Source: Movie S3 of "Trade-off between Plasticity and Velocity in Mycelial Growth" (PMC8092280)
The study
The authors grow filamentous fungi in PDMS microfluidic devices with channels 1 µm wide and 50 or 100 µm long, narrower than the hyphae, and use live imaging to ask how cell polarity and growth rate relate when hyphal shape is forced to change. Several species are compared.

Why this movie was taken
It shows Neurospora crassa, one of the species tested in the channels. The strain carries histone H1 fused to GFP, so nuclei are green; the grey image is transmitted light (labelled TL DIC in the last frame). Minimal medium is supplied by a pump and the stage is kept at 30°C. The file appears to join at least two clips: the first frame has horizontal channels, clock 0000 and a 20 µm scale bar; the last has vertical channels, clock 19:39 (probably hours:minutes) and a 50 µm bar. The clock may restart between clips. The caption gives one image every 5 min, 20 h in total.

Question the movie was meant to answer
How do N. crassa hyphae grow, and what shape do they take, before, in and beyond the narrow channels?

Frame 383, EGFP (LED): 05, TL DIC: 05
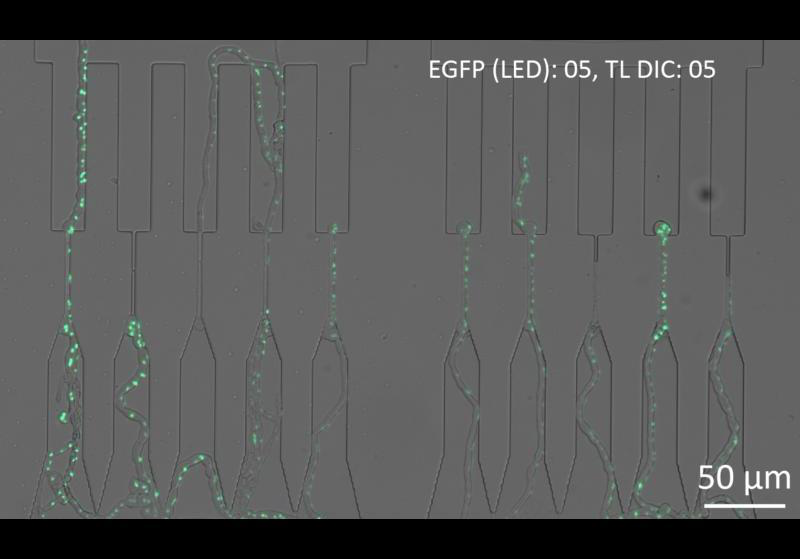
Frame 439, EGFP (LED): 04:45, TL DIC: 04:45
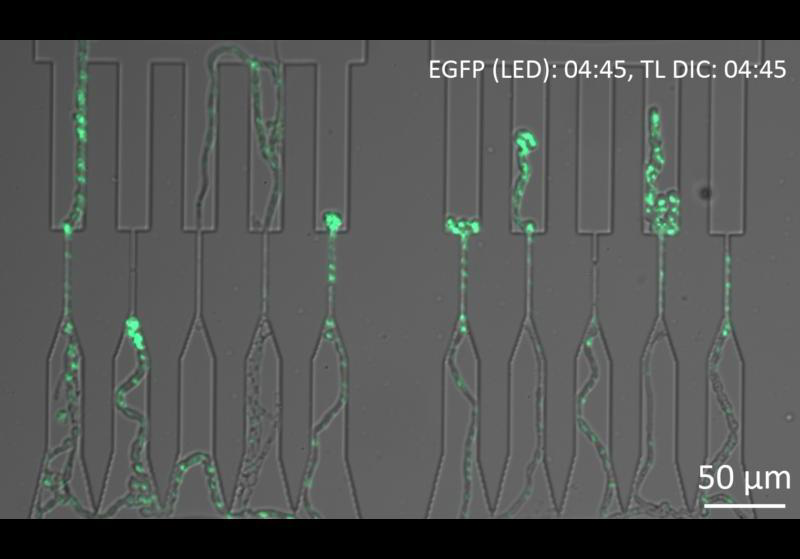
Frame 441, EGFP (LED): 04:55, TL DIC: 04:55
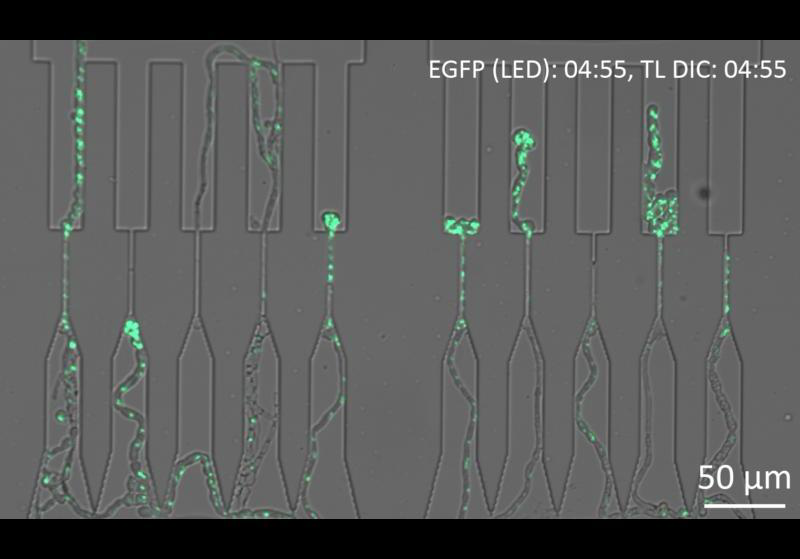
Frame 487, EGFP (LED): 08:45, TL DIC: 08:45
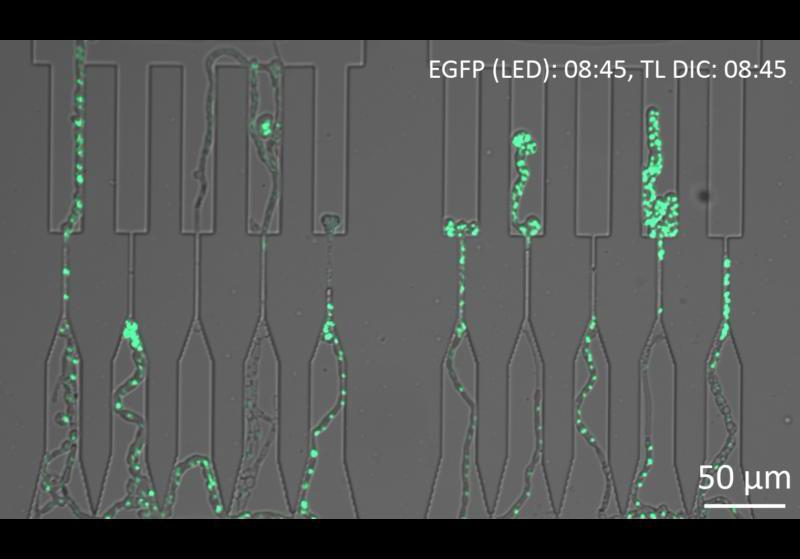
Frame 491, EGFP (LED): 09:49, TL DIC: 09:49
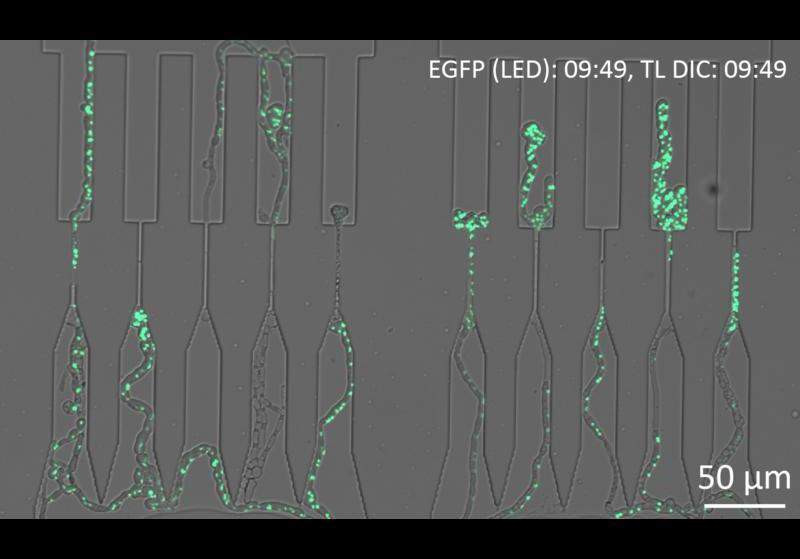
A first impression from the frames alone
Swollen, multi-lobed ends repeatedly generate new directed tips. One lobe of the fourth hypha became a tube from about 02:15, at up to 0.8 µm/min. A further lobe extended about 25 µm at 11:59-13:59. The second hypha's bulge branched across the 08:45-09:39 gap. Each burst ended. Polarity machinery therefore persists in swollen wall, and competition between sites could explain why only one lobe elongates at a time. The regrowth is seen; the mechanism is inferred.

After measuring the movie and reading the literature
A few swollen hyphal ends sprout new tubes
In this movie, only about one of eight Neurospora ends that ballooned after a narrow channel later pushed out new tubes, as did the swollen base of one other hypha; the paper already reports such regrowth, and the pictures do not show that lobes compete.

What could not be tested comes first. This strain shows nuclei only, so no polarity focus can be seen in these lobes, and no site was removed to see whether another takes over. The mechanism the first reader proposed therefore stays open, and the part that timing can test came out mainly against it.

The regrowth itself is real but rare. Of about eight hyphal ends in this movie that ballooned after the channel, one made tubes; the swollen base of one other hypha made a third. In the fourth hypha the left lobe became a tube that reached 78 µm beyond the exit by 04:45 and stopped. The right lobe, which had crept only from about 25 to 28 µm in some 9.5 hours, then extended a further 21 µm between about 12:30 and 13:49, and stopped too. The second hypha's base bulge carried a 29 µm tube after the recording gap. A quiet swollen end measured in the same way moved 0.003 µm/min.

Do the lobes compete? Several advanced together for about 50 minutes. When the left tube stopped, nothing took over for nearly eight hours. Two things speak for competition: the smaller lobes stalled while the left tube went on, and one knob in Movie S5 stalled as its neighbour lengthened. That is not enough to rest a mechanism on.

Inflow of cytoplasm cannot be excluded. The channel's nuclear signal fell during both bursts, which could mean nuclei draining into the lobes or supply running out. Crowding by the pocket walls is also untested. No second hypha is visible in the channel, though one growing inside an old hypha could escape notice.

The paper already has the central result. In swollen ends the chitin synthase signal is diffuse and weak, then visible again at the tips of multiple branches when polarised growth resumes. This points to re-assembly rather than persistence. The commentary calls recovery of normal growth rare, in keeping with the count here. Tips that re-form after cutting are well known in Neurospora.

Of four other movies opened, only S5 repeats the sprouting, in its single swollen end. S7 is ambiguous, and S1 and S8 showed no ballooned end in the frames sampled. Figures 1, 2 and S1 were viewed; Figures 3-5, Table S1 and the Methods were not.

What is left as new is one late outgrowth from one lobe. It deserves a note, not a claim.

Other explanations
1) Competition, one lobe at a time: about 15%. For: the middle and right lobes stalled near 02:55 while the left tube continued; in S5 the lower knob stalled as the upper elongated. Against: lobes advanced together for about 50 min; after the left tube stopped at 04:45 nothing took over for nearly 8 h; S5 has several near-simultaneous protrusions.
2) A separate hypha growing through the lobes: about 5%. Several hyphae in one channel are shown for A. nidulans; none is visible here, but a hypha inside an old one could be missed.
3) Passive bulging of weak wall under turgor, no focus: about 15%. Fits the round lobes; less well the long tubes.
4) Inflow of cytoplasm drives the bursts: cannot tell. Channel signal fell during both bursts (roughly 122 to 54 units at 02:05-02:35; about 85-135 at 11:29-12:19 to 22-25 at 13:49-13:59). That could mean nuclei draining into the lobes, or supply running out. Lobe signal did not rise in burst two, but it is saturated.
5) Pocket walls and crowding decide which lobe can lengthen: plausible, untested.
6) Restart after the recording gap affected the second hypha: possible for the tube; its bulge began swelling before the gap.
These overlap and do not sum to one.

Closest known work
PMC8092280 (source, opened in part): same species, device and phenomenon, with CHS-1 at new branches, in a different hypha. Left over as new: one late second outgrowth and its timing.
PMC8262946 (commentary, passages opened): swollen ends 'rarely resumed normal hyphal growth'; agrees with about 1 of 8 here.
PMC6613077 (passages opened): N. crassa tips split after hitting a wall, with the Spitzenkörper absent at the split; no ballooned end, no pause of hours.
PMC3265482 and PMC12387980 (passages opened): N. crassa tips re-form from plugged septa after cutting; same recovery of polarity, different trigger and site.
PMC8116050 (passages opened): yeast polarity sites can compete or coexist; not hyphae.
PMC4728132 (search listing only): competition between yeast sites.

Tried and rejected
Connected-tip tracking jumped between nuclei and lobes; replaced by topmost-signal traces with a 3-frame median, checked against raw frames and kymographs. One-lobe-at-a-time: contradicted for burst one. Takeover when the rival stops: contradicted by nearly 8 h delay. Stall of small lobes while the left tube grew: goes for competition and is kept as such. Nuclear inflow: my earlier claim that it was ruled out is withdrawn; a falling channel signal can also mean drainage into the lobes. My earlier phrase 'emptied parent' is also withdrawn: the funnel stretch had few nuclei but nuclei remained further back. Drift across the gap (about 8 px by 10 px) was corrected. Lobe brightness was not used as growth, because of blooming and changing gain.

